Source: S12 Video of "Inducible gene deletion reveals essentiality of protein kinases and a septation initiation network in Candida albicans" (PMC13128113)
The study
The authors remove individual protein kinases from the pathogenic yeast Candida albicans, by inducible gene deletion or by auxin-induced protein degradation, and observe growth and cell shape to get clues to each kinase's function.

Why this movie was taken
It follows cells while the kinase Dbf2 is being depleted. In the wild-type SC5314 background, one DBF2 allele is deleted and the only remaining copy is fused to a degron (AID*); the cells also express OsTIR1, so an auxin analogue triggers degradation of the tagged protein. Cells grown in YPD without the analogue were placed in a 35 mm dish under a YPD agar pad containing 1 µM 5-Ad-IAA and kept at 30°C. Single panel, transmitted-light DIC, no fluorescent marker. One image every 5 min for 24 h; the printed clock reads hours:minutes (00:00 to 24:00). No scale bar is given. Untagged control cells are in a separate movie.

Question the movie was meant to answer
How do growth, cell shape and cell integrity change over time, if at all, when Dbf2 is depleted?

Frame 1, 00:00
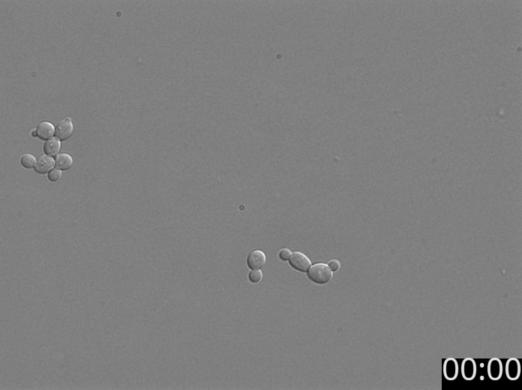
These are Candida albicans cells in the budding yeast form. Each mother polarises growth to one site to build a bud, divides its nucleus across the narrow neck, then closes the neck with an actomyosin ring and a chitin-containing primary septum, which chitinase and glucanases later cut to free the daughter. Dbf2 is an NDR/LATS-family kinase. In budding yeast it works with Mob1 at the end of the mitotic exit network, helping release Cdc14 and drive cytokinesis, and earlier C. albicans work also links it to ring contraction and septation. Here, 5-Ad-IAA should let OsTIR1 mark the only Dbf2 copy for proteasomal destruction, testing what growing cells do as it disappears.

At the start the cells look like healthy, asynchronously cycling yeast: smooth, refractile ovals carrying buds from tiny emerging knobs to nearly mother-sized daughters, with no filaments or lysed ghosts. A small cluster, a mother–bud pair and a short chain of two joined cells, each with its own bud, show that some cells re-bud before separating. That is common in growing yeast, though slightly reduced function of the single tagged copy could contribute. DIC shows neither Dbf2 level, nuclei nor septa, so this serves as the morphological baseline.

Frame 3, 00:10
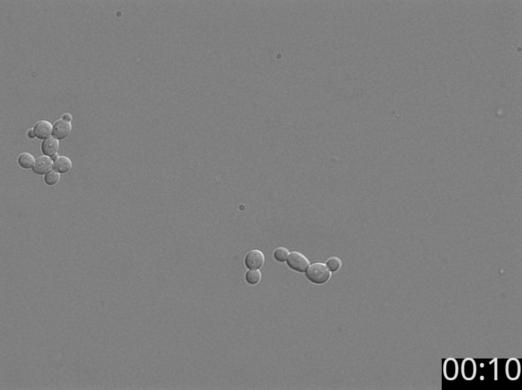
The cells are still putting their growth into buds, as yeast in rich medium normally do. Both end buds of the short chain enlarge within ten minutes, while their mothers hardly change size. In the cluster, the tiny knob on one upper cell becomes a distinct round bud with a constricted neck. The central cell also appears to start a new bud, squeezed against the cells below it. Polarised secretion along actin cables, guided by Cdc42, probably delivers membrane and wall-building enzymes to these sites, with turgor expanding the new wall. The buds' rounding fits a switch from tip growth to growth over the whole bud surface.

None of this is expected to need Dbf2, whose main work comes at mitotic exit and cytokinesis. Degradation may already be under way, since AID depletion in other yeasts often takes tens of minutes, but no cell has yet shown a failed division. Normal budding therefore says little about how much Dbf2 remains.

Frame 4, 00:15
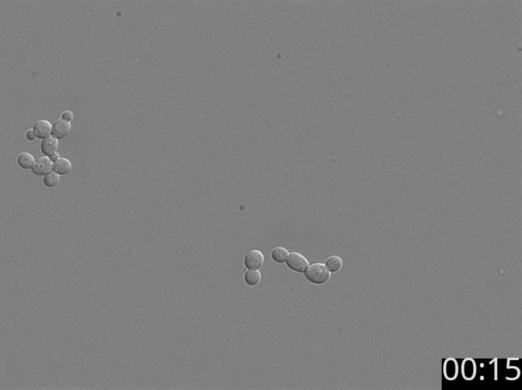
The cells are still in the same bud-growth phase, with a small gain in five minutes. The bud at the far end of the short chain is slightly wider, while its mother is about the same size and the neck between them stays narrow. In the cluster, the tiny outgrowth pressed between the central cell and the cells below is now a distinct round body, which strengthens the earlier reading that it is a new bud.

So polarity establishment, secretion and wall expansion are still working, and smooth, refractile outlines give no hint of wall failure or lysis. No pair visibly separates, but five minutes is a small part of a cell cycle, which in rich medium at 30°C usually takes over an hour, so this is not evidence of a block. The larger buds, including the one on the isolated pair, will probably be among the first to test whether cytokinesis can finish as Dbf2 falls.

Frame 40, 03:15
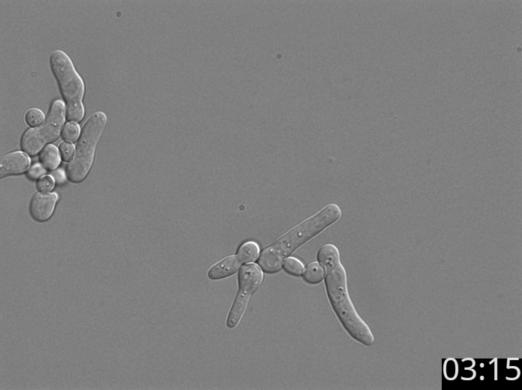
The cells have moved from making rounded buds to sustained, directed elongation, so Dbf2 loss is probably now disrupting the cell cycle. The first buds filled out by about 00:45 and several put out a second outgrowth by 01:15–01:45. These second outgrowths then became long tubes, fastest after 02:15, as did the young cell wedged in the cluster. Untagged control cells given the same treatment are still rounded or oval budding yeast at 03:15, so neither the drug nor the pad explains the tubes.

No pair clearly separates, but control families also stay bunched under their pad. Attachment alone is therefore weak evidence of failed division.

Most of the older cells hardly grow, and some look slightly smaller. If their necks are still open, cytoplasm could be moving into the growing ends, though DIC cannot show a missing septum. The isolated mother is an exception and has made a new elongated bud.

C. albicans depleted of Cdc15, the kinase upstream of Dbf2 in mitotic exit, also arrests large-budded and then forms wide filaments (PMC5995815), which fits here. The outgrowths are wide and some have constricted bases, unlike typical true hyphae. No cell has clearly lysed, so secretion and wall expansion continue.

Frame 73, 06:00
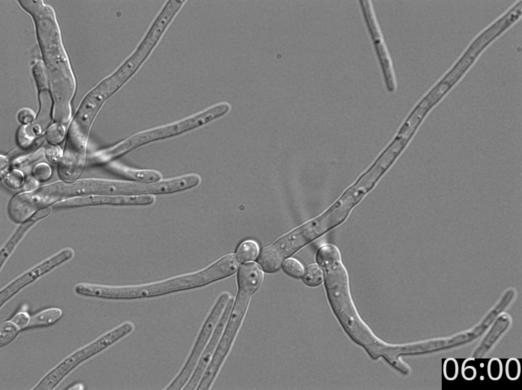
The depleted cells now pour almost all their growth into tips, so cell mass keeps accumulating. The longest tube speeds up by about two-thirds between 03:15 and 03:45, then extends at a steady pace and leaves the field by 06:00, while its rounded older neighbours barely enlarge. Newer tips are narrower than the bulging bases, suggesting tighter polarisation of secretion and wall synthesis and making the distal parts more hypha-like than I described earlier.

New polarity sites also form: one tube forks near its tip by 03:40, with one branch outgrowing the other, and the lower cluster cell makes several tubes. Growth and repeated polarisation probably continue without cytokinesis, but DIC cannot show nuclei, and few clear septa are visible.

Integrity is no longer universal. One tube in the cluster is still extending at 04:00, then collapses within five minutes, with specks beside its tip, and never grows again. It probably lysed, perhaps through a weak wall or faulty septum. In the same five minutes its round mother shrinks slightly and its contents condense. That simultaneous change suggests the two still shared cytoplasm or turgor, so the neck between them may never have been sealed. Most tubes remain intact.

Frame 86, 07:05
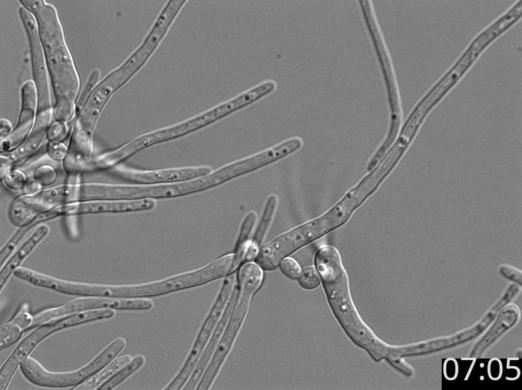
The depleted cells are still growing from their tips, but growth is increasingly uneven. Most long tubes keep extending steadily, while a slender tube in the cluster and both arms of the forked cell have almost stalled. Secretion and wall synthesis may favour some tips over others, though local damage or limited resources could also explain this.

A new polarity site also forms at the rounded base of an old wide tube, which sends out a second tube from about 06:20, opposite its first. That fits repeated polarisation without completed separation. The two tubes now beyond the central round cell are not its branches; their tips grew past it from below.

Growing tubes crowd one another. One bends to follow the longest filament after meeting it, either by mechanical deflection or the contact guidance known in *C. albicans* hyphae. Some older compartments now contain large, vacuole-like bodies, suggesting vacuolation behind growth. One tube entering the field looks coarsely granular and may be unhealthy, but no further lysis is clear.

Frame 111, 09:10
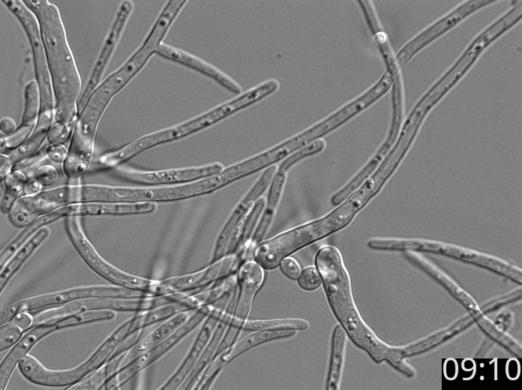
The depleted cells keep making new wall at a subset of tips and also at a new site on the side of a filament. The wide tube rising from the cluster forms a small bulge by 07:45 that becomes a slender branch, reaching the tip of a stalled neighbour by 09:10. A second polarity axis can therefore arise far behind a tip, as in hyphal branching, though no septum is clear at its base.

Tip activity remains uneven. One cluster tube extends steadily, slightly faster with time, and leaves the field, whereas the tube following the longest filament stops around 08:10. A bright spot appears on its flank at about that time, possibly a branch growing out of plane. Another tube curves across its neighbours, so contact does not necessarily stop or redirect growth.

The granular tube noted earlier appears to keep advancing, weakening the suspicion that it was failing. No further lysis or separation is clear, so elongation remains largely compatible with wall integrity.

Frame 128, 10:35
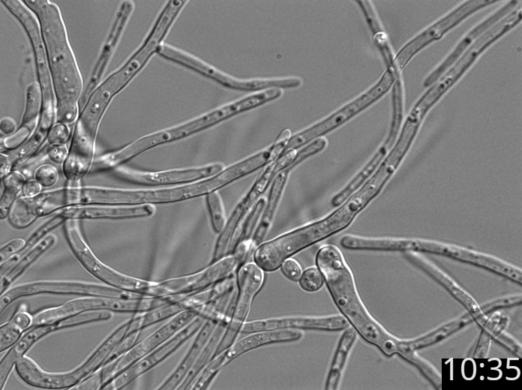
The depleted cells keep adding polarity sites well behind their tips while some existing tips stop. The wide cluster tube running beneath the stalled tips forms a small flank knob around 09:20–09:25, and by 10:35 this is a short branch. Local wall loosening and secretion are therefore still possible in an old part of the tube, without visible fission or a clear septum.

Contact has different outcomes. The branch that reached its stalled neighbour's tip turns along it and grows past. The lower cluster tube advances quickly until about 09:40, then nearly halts after meeting a thin tube close to the wide forked tube. A physical barrier could explain this, but so could independent loss of tip activity.

A stalled tip can also restart: the short arm of the forked tube, which grew from an end bud of the starting chain, lengthens again from about 09:55. Another tube grows into the field beside the longest filament. Refractile bodies shift within wide tubes, consistent with living cytoplasm. The suspected out-of-plane branch remains an unchanged bright spot, weakening that interpretation. No new lysis or separation is clear.

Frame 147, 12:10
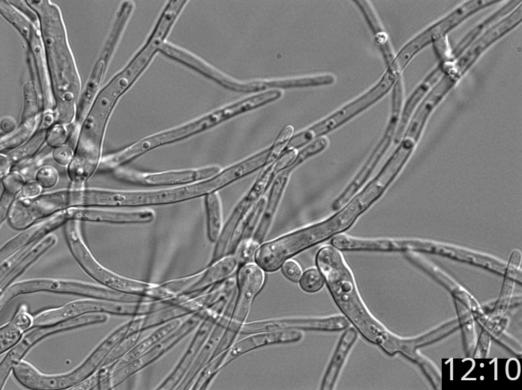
The depleted cells still build new polarity sites on old wall, while growth at several existing tips fades. The wide cluster tube, whose own tip left the field around 09:00, puts out a side branch far from its base: a notch at 10:35 is a distinct knob by 10:40–10:45. By 12:10 the branch reaches across the gap onto the longest filament and its neighbour, its bright, blurred end suggesting that it is growing out of plane. The upper cluster branch slows after about 11:05, and the flank branch nearer that tube's base adds only a little length. Most stalled tips stay stalled, so tip activity seems to be redistributed rather than lost.

The tube entering beside the longest filament advances into the narrow gap next to its neighbours, whereas the lower cluster tube slows and stops near the wide forked tube.

A round body, perhaps a vacuole or lipid droplet, appears to travel steadily along the large wide tube toward its distal end. If it is one body, no closed septum blocks that stretch, which fits failed septation, though nuclei remain unseen. No new lysis or separation is clear.

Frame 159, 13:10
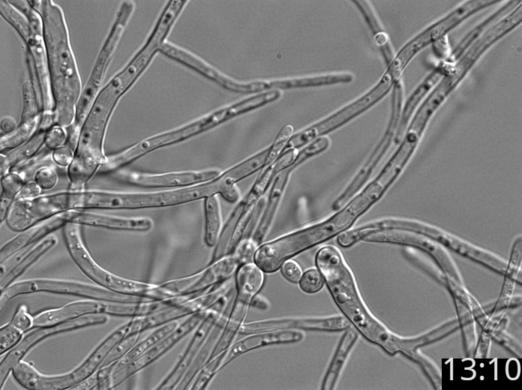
The depleted cells keep opening new polarity sites on old wall, and one advancing tip now appears strong enough to bend a neighbour. A tube near the wide forked tube meets a filament lying above it around 12:30, turns along its underside and nearly reaches its end by 13:10. The filament bows as the tip presses past, while its own end stays lodged near the large wide tube and slips back slightly. Turgor-driven tip pushing is the likely cause, though growth of the lodged filament could add to the buckling.

The wide cluster tube puts out a second flank knob by 13:00, near its first branch, which quickly becomes a rounded bud. A blurred outgrowth above the large wide tube is probably another branch growing out of plane. From about 12:50 a second blurred outgrowth appears where the wide cluster tube's distant branch crosses the longest filament; either tube could have made it. The upper cluster branch extends only slowly.

The round body I described as travelling steadily moves distally until about 12:40, then drifts back, which suggests reversible transport or cytoplasmic flow. No new lysis or separation is clear.

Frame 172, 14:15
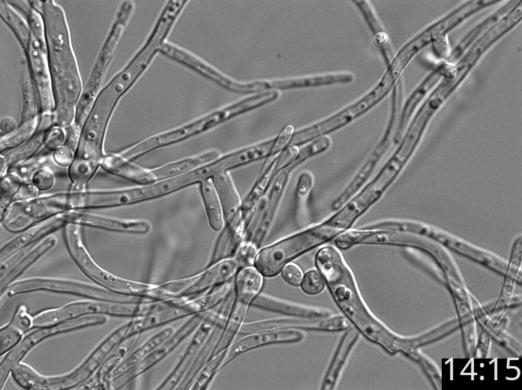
The depleted cells now put most visible growth into young branches from old compartments, while many established tips stay stalled. The second flank bud on the wide cluster tube becomes a broad branch that soon outgrows its nearly static older sibling. It reaches the bundle of neighbouring tubes around 13:30 and crosses into it. From about then the parent tube and its neighbour shift away from the bundle, probably because the turgid branch pushes against an obstacle, though their own growth could contribute.

At the base of the wide tube rising from the cluster, a new knob swells by 13:20–13:30, then elongates into a stout tube by 14:15. Another tube extends quickly from beneath the central round cell. The blurred outgrowth above the large wide tube comes into focus with a rounded tip, strengthening the branch interpretation.

The tip that bent its neighbour continues across the large wide tube, so that obstacle did not stop it. No new lysis or separation is clear.

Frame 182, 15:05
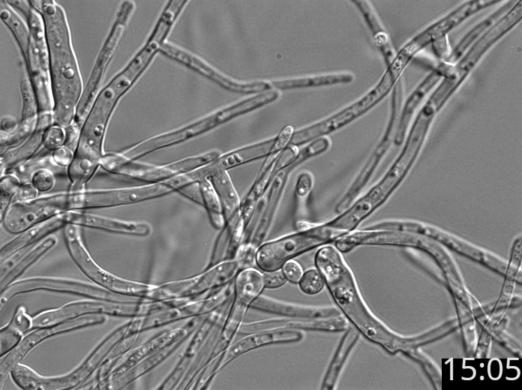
The depleted cells are still opening polarity sites on their oldest rounded parts, and these new tips now supply most of the visible growth. The central round cell, which already bears a long tube, puts out a small knob on its flank by about 14:40. Within 25 minutes it becomes a short tube reaching the adjacent small round cells. This repeats the behaviour of the earlier wide-tube base, so a new growth axis does not require a separated daughter. Repeated cell-cycle entry without cytokinesis could drive it, though DIC cannot test that, and C. albicans depleted of Cdc15 mostly stay binucleate as their filaments grow (PMC5995815). Continued polarised growth without new nuclear cycles is therefore equally possible.

The stout tube at the base of the wide cluster tube elongates steadily, crosses a neighbouring tube and reaches the older flank branch, which has stalled. The blurred outgrowth at the longest filament lengthens into a broad band reaching back across the gap toward the bent tube, so it is a growing out-of-plane branch. The bright spot on the bent tube itself does not change.

Many established tips barely move, and the tube emerging beneath the central cell slows near its neighbours. No new lysis or separation is clear.

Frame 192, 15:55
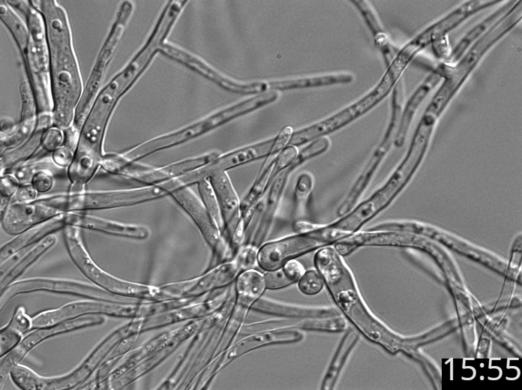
The depleted cells now confine visible growth largely to a few late tips from old compartments, while most established tips stay stalled. The stout tube from the base of the wide cluster tube does not stop at the older flank branch: it passes that branch and reaches the bundle near the central round cell by about 15:30. Its tip is then hard to follow among the neighbouring tubes, so it may have slowed or grown into another plane.

The central round cell's new tube widens as it presses against the small round cells. The nearer one shifts slightly and turns brighter, probably lifted out of focus by turgor-driven expansion. The blurred band near the longest filament now reaches the bright spot on the adjacent filament, further supporting an out-of-plane branch.

A vacuole-like body drifts toward the rounded end of the large wide tube, consistent with moving, living cytoplasm. No new lysis or separation is clear, so continued polarised growth still exceeds any obvious loss of integrity.

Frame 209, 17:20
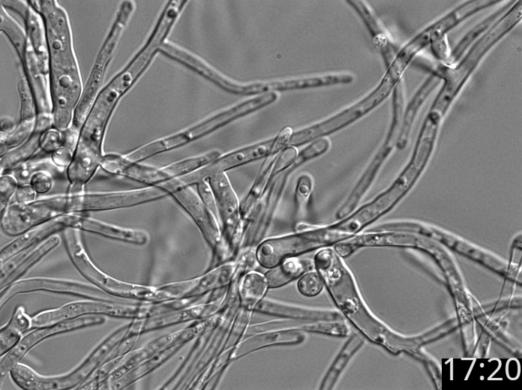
The depleted cells have nearly stopped extending, including at the late tips that supplied most of the recent growth. The central round cell's new tube stays wedged against the small round cells with little gain, and the tube beneath it barely advances. Only slight extension remains, for example at one tip in the lower cluster, and no new polarity site is clear. Crowding alone is a poor explanation, because tips in open space are also still. Nutrient depletion under the pad or accumulating defects from failed divisions are both possible.

Stalled does not mean dead. Small round bodies keep shifting back and forth inside the tubes, including a group in a long cluster filament that spreads and regroups, consistent with fluid cytoplasm. Several tubes look smoother, with sparse bodies or cross-band-like boundaries, perhaps from enlarging vacuoles; DIC cannot establish these bands as septa. Outlines stay smooth and intact, with no new lysis or separation clear, so depletion now looks more like growth arrest than wall failure.

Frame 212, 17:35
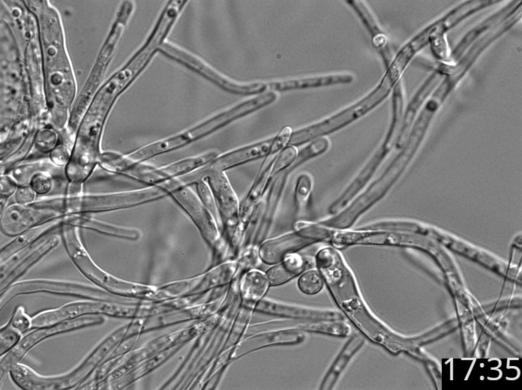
Wall integrity now appears to fail in parts of the depleted colony, ending the quiet stall. Between 17:20 and 17:25, the large wide tube beside the central round cell abruptly becomes pale, narrower and straighter along its whole visible length, and the body at its rounded end disappears. Nearby tubes stay sharp, so sudden loss of turgor is likelier than defocus. The out-of-plane band that grew from this tube's far part, the longest filament, fades in the same five minutes. The band is therefore probably a branch of that filament, sharing its turgor without a sealing septum. A dark body remaining inside then stops moving, while bodies in other tubes still shift.

Also by 17:25, a granular mass fills the space among the tubes at the cluster's far side, probably cytoplasm spilled from a burst cell, though the rupture site is not visible. A short cluster tube thins and loses its granules, perhaps draining through an open connection to a ruptured compartment. A second upright cluster tube collapses between 17:30 and 17:35.

Continued turgor against a wall no longer being renewed, or defective septation, could cause this. The earlier reading of growth arrest rather than wall failure therefore no longer holds everywhere, although most tubes remain intact.

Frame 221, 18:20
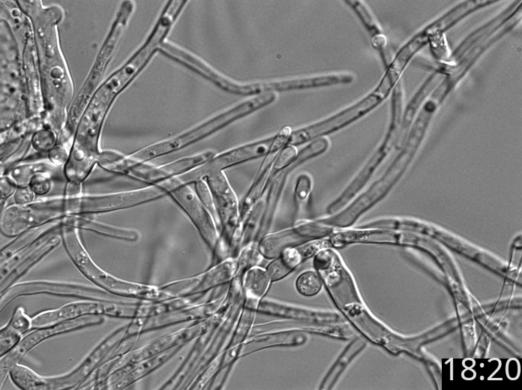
Another wide compartment of the depleted colony now appears to lose integrity, while most tips stay still. The stout upright tube in the upper part of the cluster keeps its outline until 18:10. By 18:15 it bears a rounded bulge near its far end, which is larger at 18:20. New budding would usually build more gradually than this, so a local wall failure with the contents herniating is likelier, though no escaping cytoplasm is clear.

One late tip is probably moving again. The central round cell's new tube had been wedged against the small round cells; from about 17:45 a narrow granular segment appears just beyond the displaced one and creeps forward, best explained as that tube passing it out of plane. Growth arrest is therefore not complete.

Elsewhere the tips hold position, while small bodies still shift back and forth in several tubes, so many compartments probably remain alive. A dark cross-band appears by about 18:00 where two tubes run together and stays in place; it could be a septum or overlapping bodies. Scattered failures fit long-stalled walls giving way one by one, but do not show a direct role for Dbf2 in wall maintenance.

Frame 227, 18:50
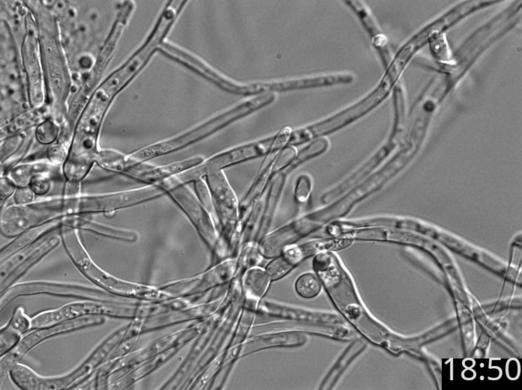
The wide upper cluster compartment now bursts, confirming that its bulge was a failing wall rather than a bud. The bulge swells until about 18:35, its outline turns lobed by 18:40, and by 18:45 the tube has collapsed to a narrow, pale remnant. Granules and a large round body, probably a released vacuole or lipid droplet, now lie outside it. The slow swelling and sudden collapse fit turgor stretching a weak spot until it gives way. A stalled cluster tube pales in the same five minutes, so it may have been connected.

Growth continues at the tip that passed the small round cells. It now shows a smooth rounded end behind which granules are packed, and it advances from about 18:25 over the neighbouring arched tubes, so wall building and turgor survive there.

The large wide tube that collapsed earlier only shifts and blurs further. The dark cross-band where tubes run together resolves into separate bodies, making a septum there less likely.

A small bleb appears on the flank of a wide lower tube around 18:40–18:45; it could be a new bud or another herniation. The neighbouring wide tube keeps its outline while its round bodies shift, so failure remains compartment by compartment. Other established tips remain stalled.

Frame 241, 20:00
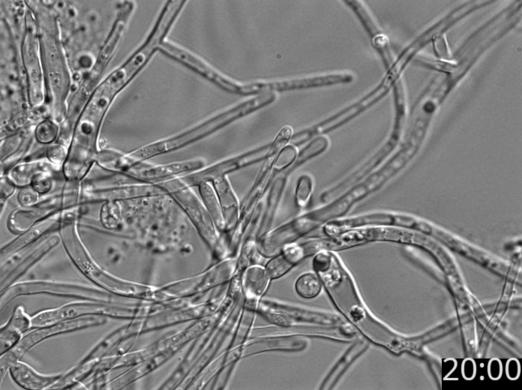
The flank bleb on the long wide tube proves to be a herniation through weak wall, and its rupture drains a large connected part of the colony. It swells into a thin-rimmed balloon until 19:15; by 19:20 only a wrinkled sac remains beside a cloud of spilled granules. In that same five-minute step the tube narrows along its visible length, its rounded base shrinks and its moving bodies largely disappear. Its two flank branches shrink inside sharp outlines, and its out-of-plane branch, most of the field away, also thins.

Such simultaneous collapse suggests turgor was shared through continuous cytoplasm, with no septum sealing it off. This is the strongest evidence yet for failed compartmentation, although open septal pores could also transmit the loss.

A bent tube at the field's edge bursts between 19:25 and 19:30, leaving specks and a narrowed remnant. The neighbouring wide upright tube keeps its shape and its bodies still shift, so it remains intact and probably alive.

The granule-packed tip beside the small round cells keeps extending along the arched tubes, gaining about two yeast-cell lengths since 18:15. Most other established tips do not resume growth, and the spilled debris then changes little.

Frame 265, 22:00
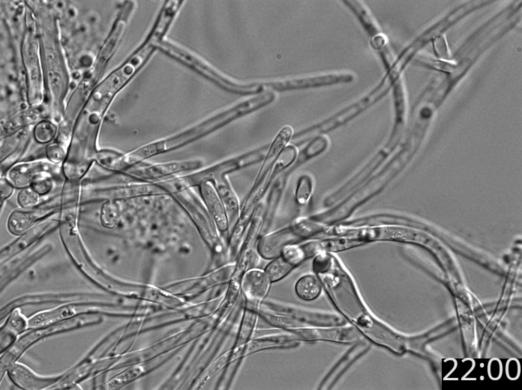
Most tips of the depleted colony stay stalled while compartments keep losing turgor, now mostly by abrupt but quiet collapse rather than ballooning. Between 21:00 and 21:05 a long tube that probably belongs to the isolated mother narrows along its length, the central cells at its base shift, and neighbouring tubes relax with it.

Between 21:40 and 21:45 the upper of two arched tubes beside the large collapsed tube fails. It is filled with dark bodies at 21:40; one frame later it is pale and narrow out to the field's edge, and the ring-like body at its lodged, rounded tip is gone. The filled tube against its flank is unaffected and its bodies shift, so the two do not share open cytoplasm. No rupture site or fresh spill is clear, so both collapses may have begun at breaks out of view.

The tip that had crept past the small round cells reaches its final position by about 20:45 and stops, still packed with moving granules. The cross-band now visible among the arched tubes is probably the rounded end of this tip rather than a septum.

The wide upright tube and the smooth, thick tube beside the free round cell keep their outlines while bodies inside them move, so they are probably still alive. No separation is clear.

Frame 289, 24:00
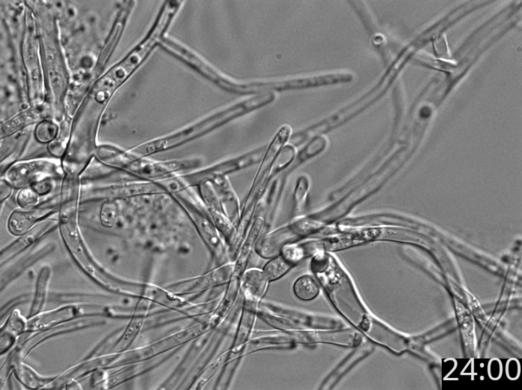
At least one part of the depleted colony can still build a polarised tip. A slender tube appears among the lower-cluster filaments at 23:00 and lengthens through 24:00, with smaller gains later. Its parent compartment is hidden, so this could be a branch or an existing tip emerging from below. A filament beside it loses its contents in the five minutes before it appears, so growth and failure occur side by side.

Turgor failures continue. The bent tube that once followed the longest filament stays dark and filled until 23:50; by 23:55 it is pale and narrow along nearly all its visible length. No spill is visible, so the break is probably elsewhere.

Bodies still shift in the wide upright tube and in the granule-packed tip beside the small round cells, so some compartments probably remain alive. Over 24 h, Dbf2 depletion is followed by repeated polarised growth instead of yeast budding, then patchy lysis in which tubes and their branches fail together. That fits failed cytokinesis, with wall failure possibly secondary. Treated untagged cells fill the field as oval budding yeast within 10 h, so the tubes depend on the tagged kinase; the control is too short to judge the late lysis.

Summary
*Candida albicans* normally grows a bud, then closes and cuts the neck. Dbf2, an NDR/LATS-family kinase, is expected from other work to act at that last stage. The cells began as ordinary budding yeast (00:00), and their first buds filled out by about 00:45. From about 02:15 polarised secretion was sustained at the next outgrowths, producing long, often wide tubes.

Between 03:40 and 16:00 the colony kept making tips, forks and flank branches, and new tips even arose from old rounded bases (06:20, 14:40). Growth shifted from older tips to younger ones and had nearly stopped by 17:20, although one late tip probably crept on until about 20:45 and another lengthened between 23:00 and 24:00.

One tube probably lysed early, between 04:00 and 04:05. From 17:20 compartments lost turgor in sudden steps: a large tube and a branch (17:20–17:25), a bulging tube (18:40–18:45), a ballooning tube with its branches (19:15–19:20), and others at 21:05, 21:45 and 23:55. A few compartments remained intact.

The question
The movie answers this well for shape. Growth continues for hours as elongating, branching tubes (07:05, 14:15), then largely stalls, and integrity fails in scattered compartments (17:25 to 24:00). Untagged control cells given the same treatment stay oval budding yeast throughout their 10 h movie and cover the field more densely, so neither the drug nor crowding explains the tubes. Control cells also stay bunched under the pad, so lack of separation is not itself evidence. Shape changes hours before widespread lysis, so a late-division defect with secondary wall failure fits best; depletion of Cdc15, upstream of Dbf2, gives similar wide filaments (PMC5995815).

Dbf2 level, nuclei and septa are invisible, so failed cytokinesis is inferred. The control ends at 10:00, so late arrest and lysis could still reflect exhausted medium. A 24 h control, and tagged cells without 5-Ad-IAA, would settle this; few starting cells were followed.

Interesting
1. Tubes and their branches collapse together. At 19:15–19:20 one tube and three branches, the farthest most of the field away, shrink within one frame while a neighbour stays filled; a tube and its probable branch do the same at 17:25, and an early tube and its mother at 04:05. This suggests continuous cytoplasm, with moderate confidence, since open septal pores could do the same. Calcofluor staining and photobleaching of cytosolic GFP would distinguish them.

2. Old rounded bases start new tips (06:20, 14:40). The growth sites are clear; renewed cell-cycle entry without cytokinesis is a guess, and Cdc15-depleted cells mostly stay binucleate (PMC5995815). Simultaneous imaging of tagged histone, a septin and a Cdc42-GTP reporter could show whether each tip follows a nuclear division.

3. Growth is unequal between generations. The small round cells between the two wide tubes are the older cells of the starting chain; they stay small while their buds become giant tubes (00:00, 07:05). Cytoplasm or nuclei may move into the buds through open necks. Confidence in that cause is low to moderate. Lineage tracking with a cytosolic marker, a nuclear label and volume measurements would test it.

